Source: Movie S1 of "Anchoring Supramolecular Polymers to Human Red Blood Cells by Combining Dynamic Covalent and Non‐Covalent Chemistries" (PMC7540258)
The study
The authors make synthetic fibres in water from small molecules (BTA monomers) that stack by non-covalent bonds. Some monomers carry benzoxaborole, a boronic acid-type group that can react reversibly with sugars such as sialic acid, which is present on red blood cell membranes. They mix these fibres with human red blood cells and study how the two interact.

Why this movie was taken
It is an in-situ time lapse of fibres and cells in buffered saline, by total internal reflection fluorescence (TIRF) microscopy, which mainly lights up what lies close to the glass. Fibres are labelled with the dye Cy3; bright signal in the single greyscale panel reports the dye. No separate cell marker is described. If this is S1, 5% of the monomers carry benzoxaborole (0.5:9.5 mix); if S2, 10%. Frame interval, total duration and scale are not given.

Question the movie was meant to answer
How does the labelled material behave over time in the presence of the red blood cells?

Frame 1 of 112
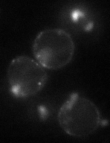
Human red blood cells are sharing saline with synthetic BTA fibres, and Cy3-labelled material already decorates the cell surfaces. A mature red cell has no nucleus and essentially no endocytosis; its bilayer rests on a spectrin skeleton and carries sialic acid-rich glycoproteins, mainly glycophorins. Benzoxaborole on some monomers can bind these sugars reversibly. Each bond is weak, but a fibre offers many, and because its monomers are held non-covalently, bound ones might rearrange or cluster along the stack. The experiment asks whether the labelled material stays put, spreads, gathers or detaches over time.

Three rounded cells are outlined by a faint Cy3 rim, and with no separate cell marker described, this most simply means that labelled material coats their membranes. The coat is uneven: small puncta stud the rims, including near the contact between two touching cells, and larger patches or clumps sit on or against all three. Other bright aggregates lie apart from these cells, so not all the material is on them. The blurred patches probably lie outside the sharpest plane. Single fibres are not resolved, and one frame cannot separate sugar binding from non-specific adsorption, nor tell whether dye has entered a cell.

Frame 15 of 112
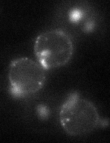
Labelled material at the contact between the two touching cells comes and goes before it settles there. A bright body appears at frame 3, is lost at 4-5 and returns by 7, then shows as a short, curved body, a compact spot and an elongated body again. This in-and-out movement suggests part of a flexible or tumbling fibre cluster that dips in and out of the lit or focal layer while held elsewhere, probably jostled by thermal motion, rather than steady growth. Many weak benzoxaborole-sugar bonds could hold it while single bonds break and re-form, but non-specific adhesion or trapping between the cells would look similar.

Small puncta also rearrange along the upper cell's rim, whereas one on its neighbour hardly moves, so mobility differs between sites. At frame 10 the focal plane shifts: the off-cell aggregates blur and the upper cell's outline narrows by about a tenth as its inner patch sharpens. The smaller outlines and new puncta on the lower cell therefore cannot be read as shrinkage or recruitment. All three cells remain round and coated, with no clear uptake.

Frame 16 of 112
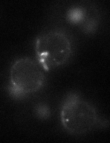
The labelled material stays gathered on the membrane where the two cells touch, and it now resolves as several joined or closely packed pieces. The blurred inner patch becomes a short, two-lobed bar, with a compact spot and a rod trailing along the contact below it. The bar is only slightly thicker than an isolated punctum, so its thickness cannot tell one fibre from a thin bundle; the pieces probably lie at different heights beside the curved membrane.

Focus probably shifted again in this one step: off-cell aggregates blur and dim, and all three outlines shrink slightly and fade, as expected if rounded cells are now sectioned farther from their widest point. The fading is therefore not evidence of fibre detachment, nor the smaller outlines of cell shrinkage. Likewise, two faint spots now within the upper cell's outline could sit on its membrane cap rather than inside it. Some of the shape changes I attributed to tumbling may also reflect focus. The lower cell keeps one inner punctum almost in place, consistent with a firmly held site.

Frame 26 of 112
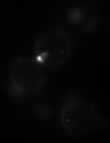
The fibre material at the cell-cell contact behaves as two parts: an anchored bar and a mobile partner. The bar keeps its position on the upper cell, briefly showing a hooked end. The rod beneath it becomes a broad, bright body at frame 17 that reaches past the upper cell's edge over its neighbour until about 20, then draws back to a spot with a faint tail by 23. At 25 it curls up toward the bar's tip, and by 26 it is a spot far brighter than the bar, at the outer edge of the contact. A flexible strand tethered near one end and swinging thermally could do this.

The material's total signal, judged against the rims and aggregates, roughly doubles in the 17-19 excursion and returns to near its earlier level by 23, then nearly doubles again in one step at 26. Compaction within the plane would not add signal, so part of the strand probably swings from deeper water into the lit and focal layer. Recruitment is not shown.

Rims, puncta and off-cell aggregates all dim together in frame 26, which is display rescaling to the bright spot, not detachment; the fading in frame 16 may partly share this cause. The puncta within the upper and lower cells' outlines hardly move, which favours attachment over free diffusion inside.

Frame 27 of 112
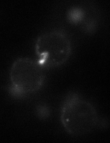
The fibre material at the cell-cell contact opens out within a single frame step, and its two parts now look like one continuous, bent strand, a single fibre or a thin bundle. A hooked upper end stays on the upper cell where the bar was, and a straight arm runs from its bend down to the bright spot. That spot has swung back from the outer edge of the contact and moved along it toward the neighbouring cell. This revises my reading of a separate bar and partner, although overlapping pieces could look the same. A flexible bundle held near its bend, with a thermally moving end, fits best; which bonds hold it, and whether the bright end touches both cells, remain unknown.

The rims, small puncta and off-cell aggregates all brighten together as the spot loses its dominance, supporting display rescaling in frame 26 rather than detachment. The bundle's total signal falls by about a quarter in this step, so the spot's brightening was not lasting recruitment; part of the end is probably leaving the lit or focal layer as it swings. Isolated puncta on the upper and lower cells hold their positions.

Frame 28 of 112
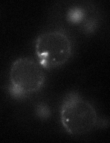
The fibre material at the cell-cell contact loses its visible connection in one step, while both ends stay where they were. The upper bar keeps its place on the upper cell, its outer end now nearly meeting that cell's coated rim. The former bright spot is a short rod with a blurred tail, shifted only slightly, and only haze remains where the straight arm joined them. The arm may have bent out of the focal plane or TIRF field, or two overlapping pieces may have separated. This weakens my case for one continuous bundle, and it does not show breakage. Either way, the bar is the steadier attachment.

The rims and off-cell aggregates again brighten as the spot dims, consistent with display rescaling. Two puncta depart from that trend: one on the upper cell brightens more than its neighbour, while one on the touching cell fades into haze. Small movements in depth could explain both, so neither shows binding or release. The third cell's punctum stays fixed.

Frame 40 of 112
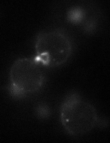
The fibre material at the cell-cell contact behaves like one flexible bundle that repeatedly folds and reopens while part of it stays held on the upper cell. The bar there barely moves, while the rest forms a curved arm by frame 32, a zigzag joined to the bar at 34, separate-looking pieces at 36 and a nearly closed triangular loop at 38. Because the connection keeps returning, the gap at frame 28 was more likely bending out of focus than separation, although overlapping pieces remain possible.

At 39-40 the loop opens outward and its lower arm leads to a bright spot where the two cell outlines meet, as at frame 26. The bundle's total signal rises by about half at the same time. This is probably a free end that had been out of the lit or focal layer swinging into it, though material arriving cannot be excluded from these frames alone. Thermal motion around a few holding points would suffice. The simultaneous rim dimming again fits display rescaling.

The touching cell regains a distinct punctum beside its blurred patch by about frame 32, through either focus or rearrangement. The third cell's inner punctum stays fixed while its rim puncta vary.

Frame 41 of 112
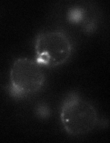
The fibre bundle at the cell-cell contact lets its bright end down within one step, while the rest stays held on the upper cell. The compact spot where the two outlines meet becomes a short, thick rod reaching back along the lower arm, and the triangular loop rounds into an almost closed ring, with only haze between the rod and the bar. The bar keeps its position, so it remains the steadiest attachment. The bright end probably tilted or unfolded toward the upper cell: less of it lies beyond that cell's edge, and the bundle's total signal falls by about a tenth. That fits an end beginning to leave its brightest position rather than lasting recruitment, though movement during the exposure could also smear a spot into a rod.

The rims and off-cell aggregates brighten together, as expected from display rescaling. The upper and third cells' inner puncta hold their positions, whereas the punctum beside the touching cell's patch blurs into a streak along the rim, through focus or local rearrangement. All three cells stay round.

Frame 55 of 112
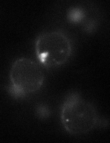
The fibre bundle beside the cell-cell contact closes, collapses, reopens and collapses again, while its upper bar stays held on the upper cell. The rounded loop tightens into a small ring by frame 43 and becomes a compact wedge by 48. By 50 an arm reaches across to the upper cell's outer rim, by 53 the loop is closed again, and by 55 it is another wedge. Since the first wedge reopened, the present one is probably another folded or tilted state, not permanent condensation. A flexible bundle with a few lasting attachments and a thermally moving remainder still fits, and this repeated cycling favours one connected bundle over chance overlap.

In its compact states the bundle lies within the upper cell's outline, so attachment to that cell alone could hold it; a lasting bridge to its neighbour is not shown. The upper and third cells' inner puncta stay fixed, and no net gain, spreading or uptake of material is evident.

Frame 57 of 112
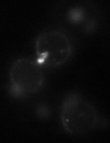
The fibre bundle opens again from its collapsed state, so the second wedge, like the first, was a temporary fold rather than permanent condensation. Over two steps the bright upper mass resolves into a bar bent into a slender arm, and the brightest part is now the opposite end, which swings outward to where the two cell outlines meet. The bend, on the upper cell, hardly moves throughout, so the firmest hold is probably there rather than along the whole bar.

Brightness has not simply shifted from one part of the bundle to another: its total signal rises by about two fifths as the end swings out, while the rest of the field, after allowing for display scaling, stays level. Neither in-plane folding nor dye-bearing monomers moving along the stack would add signal. The simplest explanation is that the free end swings into the lit or focal layer, as I inferred at frame 40. The end now sits close enough to touch the neighbouring cell, though its repeated swings argue against a firm bond there.

The isolated puncta on the upper and third cells stay put, and the general dimming again fits display rescaling.

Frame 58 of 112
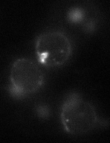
The fibre bundle at the cell-cell contact draws its free end back within one step, while its bar and bend stay almost exactly where they were on the upper cell. The end shrinks from a bright two-lobed mass to a smaller spot and swings from the meeting point of the outlines to just inside the upper cell's edge. Such a quick retreat supports a flexible end moving thermally around a firm hold at the bend, and gives no sign that the neighbouring cell has captured it. The bundle's total signal drops by about a third, back to its level before the swing, so the end has probably tilted out of the lit or focal layer; the bar and arm look brighter mainly because the display is no longer scaled to that end.

Most rims brighten together, again as expected from display rescaling. On the third cell, however, separate rim puncta now form a near-continuous streak that brightens more than the fixed punctum beside it. This may be a fibre settling along the membrane or coming into focus; one frame cannot show new binding.

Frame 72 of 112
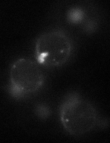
The fibre bundle at the cell-cell contact keeps cycling through open and folded shapes while its bar stays held on the upper cell. It closes into a triangle by frame 63, extends its lower end along the contact by 65, swings that end outward to the meeting point of the outlines by 67, forms a ring at 70 and is a compact two-lobed mass at 72. The end lies clearly past the upper cell's edge at 67-69 and hovers there until about 71, so it can stay near the neighbour for several frames. It then withdraws, so no lasting capture is evident. Thermal bending around a few persistent attachments remains sufficient, and the bundle shows no steady growth or spreading.

On the third cell, the rim streak from frame 58 breaks into puncta by 65 and then becomes faint and diffuse, so it was not a stably settled fibre; local mobility or focus could explain this. The fixed punctum beside it stays put. Two puncta become distinct on the touching cell at frame 72, one on its outer rim and one beside its blurred patch, but arrival cannot yet be separated from a change in depth.

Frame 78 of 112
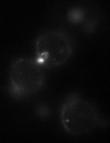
The fibre bundle at the cell-cell contact unfolds from its compact state, then swings its free end back to where the two cell outlines meet, while the bar and bend stay held on the upper cell. The mass opens into a hook by frame 74 and a triangle by 77; the end then compacts into a bright spot in a single step. It took a similar pose at frames 26, 40 and 57, and as then the bundle's total signal jumps, here by almost half. This is probably the same end swinging again into the lit or focal layer within reach of the anchored bend, not progressive accumulation. Brief, reversible contact with the neighbouring cell could also favour this spot, but binding there is not shown. The general dimming again fits display rescaling.

The two puncta that appeared on the touching cell at frame 72 fade by the next frame, so they were not stable arrivals, whereas one on its upper rim persists from 73. On the third cell, rim puncta sharpen at 77 and blur into a streak at 78, but its inner punctum stays fixed.

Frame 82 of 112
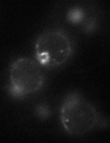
The fibre bundle at the cell-cell contact keeps its free end by the meeting point of the two cell outlines for four frames, 78-81, then lets it go and closes into a ring against the upper cell. The end stretches outward into a rod at frame 79 and contracts to a thick, bright body at 80, when the link to the bar is lost from view. The lower arm is visible again at 81, and by 82 the end lies within the upper cell's outline, much dimmer, and the bundle's total signal is back at its level before the swing. The bar barely moves, so the gap was again probably an arm bent out of focus.

At frame 79 the end is at its farthest past the upper cell's edge, yet the stay is no longer than at 17-20 and 67-71. It could reflect brief, reversible contact with the neighbour, but slow thermal bending would look the same. Release argues against firm capture.

The inner puncta on the upper and third cells stay fixed. The touching cell's upper rim punctum, which I called persistent, smears into a streak by 81, through focus or local mobility. The general brightening again fits display rescaling.

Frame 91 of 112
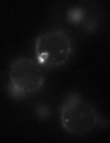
The fibre bundle at the cell-cell contact runs through another round of opening and closing, with its bar and bend still held on the upper cell. The ring opens into a hook by frame 83, closes again at 85, then unfolds until the free end stretches along the contact at 88. At 89 that end swings outward to the meeting point of the outlines, but by 91 it has folded back as a bright, thick body against the upper cell's rim, closing a small loop. This visit near the neighbour is brief and the one at 78-81 lasted four frames; both ended in release, so stays of unequal length fit bending, though short contacts remain possible. No net growth is evident.

A punctum appears on the touching cell's outer rim at 83 and is gone by 85, as at 72: either transient contact or passage through focus. The upper cell's rim punctum blurs into its coat, while inner puncta on the upper and third cells stay fixed. The dimming at 91 again fits display rescaling.

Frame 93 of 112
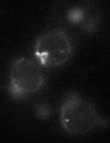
The fibre bundle at the cell-cell contact closes into a ring against the upper cell, then throws its free end out in one step to that cell's own outer rim, with bar and bend still held. By frame 93 it looks like a strand folded twice: from the bar and bend, one arm runs down toward the contact, then doubles back and crosses near the bar's tip to the rim. A similar reach appeared at frame 50. This suggests a second flexible point, although a branch or overlapping piece could look the same. The end now lies along the upper cell's rim to one side of the junction, so its reach is not confined to the neighbour's edge. Most of its outward swings have still gone to the junction, which may reflect only where the bend is held.

The dye is spread more evenly along the bundle, and rims and fixed inner puncta brighten with it, again fitting unfolding plus display rescaling. On the touching cell, a punctum on the upper rim and a streak within the blurred patch become clearer. The streak may be a fibre bundle coming into focus; new binding is not shown.

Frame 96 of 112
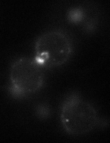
The fibre bundle at the cell-cell contact swings its far segment from the upper cell's outer rim down to the meeting point of the outlines, then folds it up, while the bar and bend stay held on the upper cell. The end fades to a thin tail at frame 94, and by 95 the bundle reads as one open ring: bar, bend, faint side arm, bright lower arm and an upturned tip. By 96 the lower arm and tip have become one short, thick, bright body. This supports the second flexible point I proposed at frame 93 over a separate crossing piece. Folding shortens the end here but is not the whole reason for its brightness: the bundle's total signal rises by almost half from 94 to 96, so more of the strand has probably swung into the lit or focal layer. Thermal bending still suffices, and capture by the neighbour is not shown.

On the touching cell, the streak within the blurred patch becomes a punctum at 94, partly returns and then fades, so it was not stable new binding. The inner puncta on the upper and third cells stay fixed, and the general dimming again fits display rescaling.

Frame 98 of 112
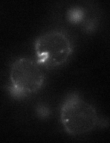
The fibre bundle at the cell-cell contact unfolds over two steps into an open zigzag, while its bar and bend stay held on the upper cell. The thick bright end at the outlines' junction first draws inward and splits into two lobes at frame 97. By 98 it has thinned into a lower arm ending in a modest bright spot with a faint tail. The bundle's total signal falls by about a third over these steps, so the end has not only unfolded: part of it has probably tilted out of the lit or focal layer, as thermal swinging would do.

At 98 the bar's outer tip also appears to continue into the upper cell's coated rim while the lower arm ends separately. This weakens my frame 93 reading that the far end doubles back to that rim: the bar may have its own extension there, or simply overlap rim-bound material. It could be a second attachment, but binding is not shown.

On the touching cell, the punctum in the blurred patch sharpens again, through focus or local movement. Inner puncta on the other cells hold their places, and the general brightening fits display rescaling.

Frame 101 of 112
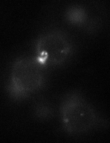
The fibre bundle at the cell-cell contact folds from its open zigzag into a compact ring, then rebuilds its bright end beside the neighbour, while its bar and bend stay near their usual places on the upper cell. The lower arm shortens to a spot at frame 99. By 100 the bar and bend are two close lobes over a thick end, which broadens toward the outlines' junction at 101. The moving end again fits thermal bending. The split into two lobes comes just as focus changes, so it may show two held spots at a different height rather than a new fold; neither capture nor added material is shown.

At 99, coated material along the upper cell's rim runs past the bar to the lower spot, and at 101 the bar's tip ends separately. Overlap with rim-bound material is therefore likelier than the bar extension I suggested at frame 98.

A second inner punctum sharpens on the third cell at 100-101, where only faint haze lay before, as the fixed one blurs in place. Outlines and off-cell aggregates blur too, so a focus shift, beyond display rescaling, probably revealed material at another height, perhaps on the membrane cap, rather than new binding or uptake.

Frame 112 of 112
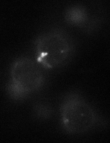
The fibre bundle at the cell-cell contact makes one more bright swing past the upper cell's edge at frame 104, then lets out a slender tail, while its bar and bend stay held on the upper cell. From the compact mass at 105, a faint tail emerges at 106 pointing toward the neighbour. It hangs below the contact at 107-108, swings as a blur at 109 and lies beneath the upper cell from 110 to 112. It resembles the rod seen at frame 16, so it is probably the same free segment, although a separate fibre coming into focus is possible. The bundle's total signal falls as the bright end gives way to the faint tail, so unfolding is not the whole cause: the end has probably moved into a dimmer layer. The swing away again argues against lasting capture by the neighbour.

The bar and bend appear as two closely spaced spots through 109, join by a U-shaped arm at 110 and merge by 112, so they may mark neighbouring attachments.

The third cell's second inner punctum stays in place, only slightly dimmer by the end, and the first sharpens and blurs without recovering its earlier contrast. Outlines and aggregates stay blurred, so focus has not returned. The movie ends with the cells still round, and no clear net spreading, accumulation or uptake of labelled material.

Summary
Synthetic BTA fibres share saline with human red blood cells, whose membranes carry sialic acid-rich glycoproteins that benzoxaborole could bind reversibly. Many weak bonds could hold a fibre while single bonds open and re-form. From frame 1, Cy3-labelled material unevenly coats three rounded cells. Focus steps at frames 10 and 16 bring out a bright fibre or thin bundle near the contact between two cells. Its bar and bend then stay held on the upper cell while the rest moves. It opens at 27, loses its visible link at 28, forms loops at 38-41, collapses and reopens between 48 and 57, retracts at 58, closes a small loop at 91 and trails a slender tail from 106. Its free end repeatedly passes the upper cell's edge toward the neighbour and leaves, staying up to four frames or so, as at 17-20 and 78-81. Each bright swing raises the bundle's total signal, by about two fifths to twofold, and the signal then falls back. The end therefore probably moves in and out of the lit or focal layer instead of only folding. Thermal bending around a few attachments would suffice. Several inner puncta stay fixed while rim puncta rearrange. The cells stay round, and most general dimming is display scaling, with focus loss again from frame 100. Frame interval is unknown.

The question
The movie answers the question partly. Labelled material is already on the cells at frame 1, and one bundle stays held at its bar and bend while its free part swings, best seen at frames 26-28, 57-58, 78-82 and 106-112. Isolated puncta persist in place, such as the third cell's at 28, 58 and 91, whereas some rim signals come and go. I see no clear net clustering, spreading, detachment or uptake, although changing display scale hides bleaching and makes slow redistribution hard to exclude. Neither cells nor bar move, so holding by the glass beneath cannot be separated from holding by the cell. The paper's other movie repeats frames 41-112 of this recording exactly and then runs on, with the bar still held. It is therefore not an independent sample, and the files alone cannot say whether the fibres carry 5% or 10% benzoxaborole. Without a fibre lacking benzoxaborole or a sugar-blocking control, attachment cannot be assigned to sialic acid, nor rearrangement of monomers shown.

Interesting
First, the bundle pivots about a nearly fixed bend. This may mark a local group of bonds, leaving the rest free. In related work, benzoxaborole BTA fibres on sialic acid-bearing lipid bilayers gathered their ligands at a few sites [PMC12452917]. I am confident of the unequal mobility but unsure of its cause. Sialidase treatment, competing free sugar and fibres without benzoxaborole would test it, and fast tracking could test for thermal motion.

Second, several inner puncta barely move. Some red cell glycoproteins, such as band 3 and glycophorins C and D, are linked to the spectrin skeleton, whereas the abundant, sialic acid-rich glycophorin A is thought mostly not to be [PMC5746815]. Slow receptors are therefore only one explanation; multivalent binding or sticking to glass is also possible, and my confidence is low. Depth stacks, glycophorin labelling and tracking after skeleton disruption could separate these.

Third, the free end repeatedly approaches the neighbouring cell without lasting capture, and usually brightens there. Too few receptors, insufficient benzoxaborole or a gap in height could explain the lack of capture. I am moderately sure there is no lasting capture, but brief contact is possible. Fast three-dimensional imaging with a membrane dye, in separate recordings at 5% and 10% benzoxaborole, would measure contact and dwell times.

